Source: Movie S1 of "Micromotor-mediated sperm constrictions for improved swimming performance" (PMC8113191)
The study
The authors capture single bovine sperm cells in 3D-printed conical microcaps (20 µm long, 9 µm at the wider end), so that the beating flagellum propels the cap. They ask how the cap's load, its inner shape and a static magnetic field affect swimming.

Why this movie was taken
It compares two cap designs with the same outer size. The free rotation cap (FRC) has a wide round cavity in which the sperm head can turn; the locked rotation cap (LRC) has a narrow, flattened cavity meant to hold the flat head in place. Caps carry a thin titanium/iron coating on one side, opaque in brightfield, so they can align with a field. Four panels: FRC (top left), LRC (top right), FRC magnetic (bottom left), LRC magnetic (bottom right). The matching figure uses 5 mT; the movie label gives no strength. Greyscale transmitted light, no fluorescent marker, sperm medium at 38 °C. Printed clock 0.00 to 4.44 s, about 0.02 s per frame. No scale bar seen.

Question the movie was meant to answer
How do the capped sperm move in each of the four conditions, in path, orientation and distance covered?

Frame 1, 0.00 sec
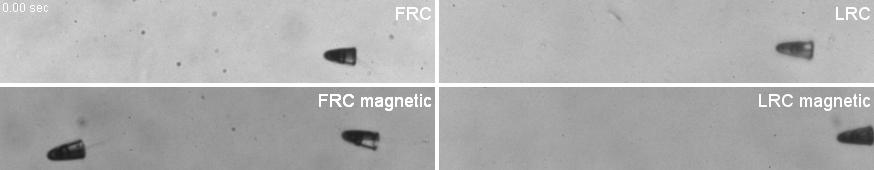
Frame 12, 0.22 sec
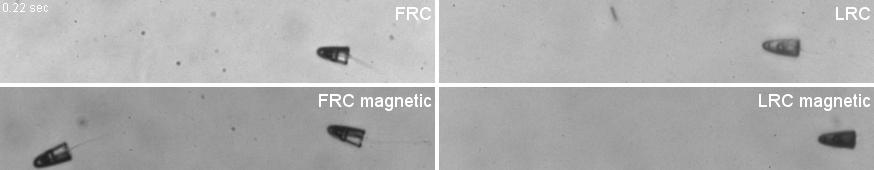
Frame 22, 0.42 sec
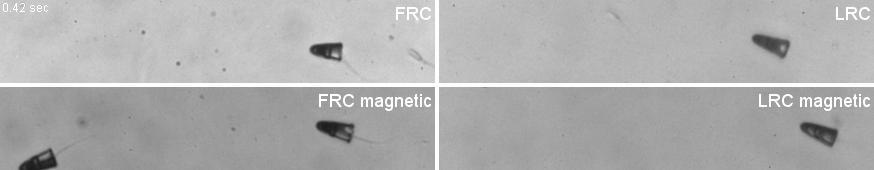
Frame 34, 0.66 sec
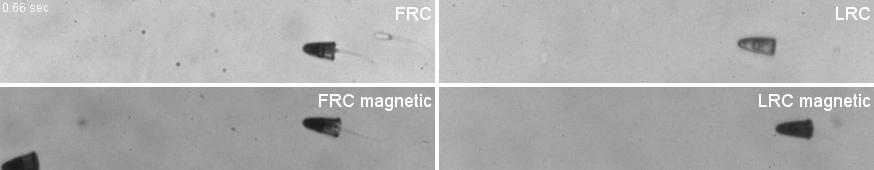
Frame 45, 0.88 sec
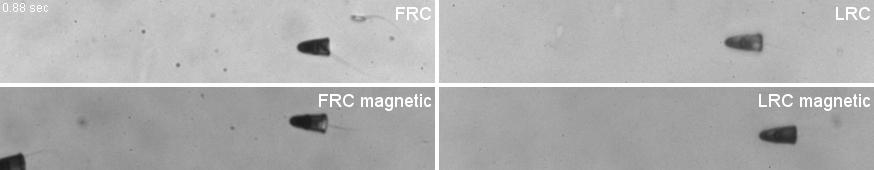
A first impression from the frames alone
A nearly stationary free sperm seems to be drawn sideways into the wake of the passing capped sperm. Seen: a flat head repeatedly turns edge-on beside the LRC path and drifts by less than about half a cap length from 0.00 to 3.16 s, in the same direction as the cap travels. The cap passes it, about one cap length away, at roughly 3.0-3.7 s. A free head then appears progressively nearer the cap's line (3.66-3.92 s) and ends up behind the cap, displaced backward (4.02-4.26 s). The notes treated the head behind the cap as a separate free sperm. Established: a sperm is usually a pusher, which draws fluid in from its sides and expels it fore and aft, so inward then backward displacement is the expected pattern. Inference: the passing swimmer's flow, or a direct sweep of its tail, dislodged and entrained a loosely held sperm. The shift looks fast for far-field flow, so tail contact or the sperm's own swimming remain strong alternatives. The head's identity across pale phases is also inferred.

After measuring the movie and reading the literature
Passing capped sperm drags a neighbour into its wake
In the one such encounter filmed, a nearly stationary sperm was pulled sideways and then backwards behind a passing sperm carrying a printed cap, and three loose specks at the same distance were pulled sideways in much the same way, so fluid flow probably explains most of the pull.

First, the limits. This is one sperm beside one capped swimmer. Depth, the far tail and added beads are unavailable, no other sampled movie holds such an encounter, and the cause is inferred. A simple point-force sketch did not give the inward shift; it failed for specks too, so I trust the specks more.

A sperm pushes fluid behind it, and fluid must then come in from its sides. The first reader suspected that a nearly stationary sperm, passed by a sperm in a locked-rotation cap, was caught in that inflow.

What is seen: there is only one cell, followed through every phase of its rolling, while another free sperm leaves early. For three seconds it rolls but crawls at only 2-3 µm/s, against about 84 µm/s for free cells in the paper. As the cap passes about 17 µm away, the head goes about 15 µm toward the cap's line and about 12 µm backward, tail first. Before arrival it never shifted inward by more than 0.6 µm over the same time span.

The reader asked for tracers, and the panel happens to contain loose specks. Three could be followed from before the cap to well behind it, all on the sperm's side at a similar distance. All three, of three, moved inward by about 8-10 µm and backward by 3-6 µm. They neither swim nor have tails, so flow is enough for most of the sideways pull. Most other specks stay put, so the picture is not shifting. Across the path the evidence is less clean: one weakly tracked speck went inward and strongly backward, another ended further out.

What does not match: the sperm starts inward earlier than the specks at every smoothing tried, and by 30 µm behind the cap centre has gone about 11 µm backward against their 2-6 µm. Its tail also begins to turn before its head moves. I infer that the tail, which trails toward the cap's line, enters the wake first or touches the cap. Contact and release of an attached tail are not excluded.

All five figure files, the supplementary text and the main-text passages I read follow only caps and single cells. The nearest paper I opened saw bovine sperm flow with beads; algae also carry particles along. What is left as new is one example with a capped sperm and a live neighbour. The observation is firm; the flow explanation is partly supported.

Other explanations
1) Tail contact or sweep as the main cause (about 0.15). For: tail angle falls at frames 111-150, before the head's inward move; earlier onset and larger backward shift than specks; projected overlap with the cap at frames 144-198. Against: 3 of 3 tail-less specks go inward nearly as far; smoothed cap speed shows no arrest. Depth unknown.
2) Own swimming (about 0.05). For: alive and rolling. Against: the main move is tail-first and opposite to the earlier crawl.
3) Release or recoil of an attached tail (about 0.1, may combine with flow). For: it beats and rolls yet hardly advances. Against: no anchor seen; specks move likewise.
4) Two sperm, stage drift or splice (<0.02): excluded by tracking and static specks.

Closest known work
Nearest: PMC5466690 (opened, passages): beads show that swimming bovine sperm displace nearby fluid, more in standard than in viscoelastic medium. Same: bovine sperm flow seen by tracers. Left as new: a capped sperm, and a live neighbour displaced into its wake, once. PMC4992151 (opened, passages): algae move beads by far-field loops and near-field entrainment; same idea, but front-mounted flagella and passive beads. PMC6197292 (not opened, search text): simulated sperm clustering by flow. PMC8225031 (not opened, search text): sperm are pushers. Searches 26-28, 31-33, 35, 36 found no report of this event; they cover only openly licensed titles and abstracts.

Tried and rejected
Two-sperm identity and stage drift: rejected. Smoothing as the cause of the sperm's early onset: rejected, the lead remains at 1, 9, 17 and 25 frames. Tether pivot: undecided, the distal tail is not visible. Force-dipole sketch: came out against the flow reading and also failed for specks. Pooled speck averages: weak, diluted by fixed dots. Specks E and F: rejected, E ends early and F merges with D. My first report called the interpretation supported; lowered because the backward shift and the timing differ from the specks. Persistence after passing: not testable, the movie ends.

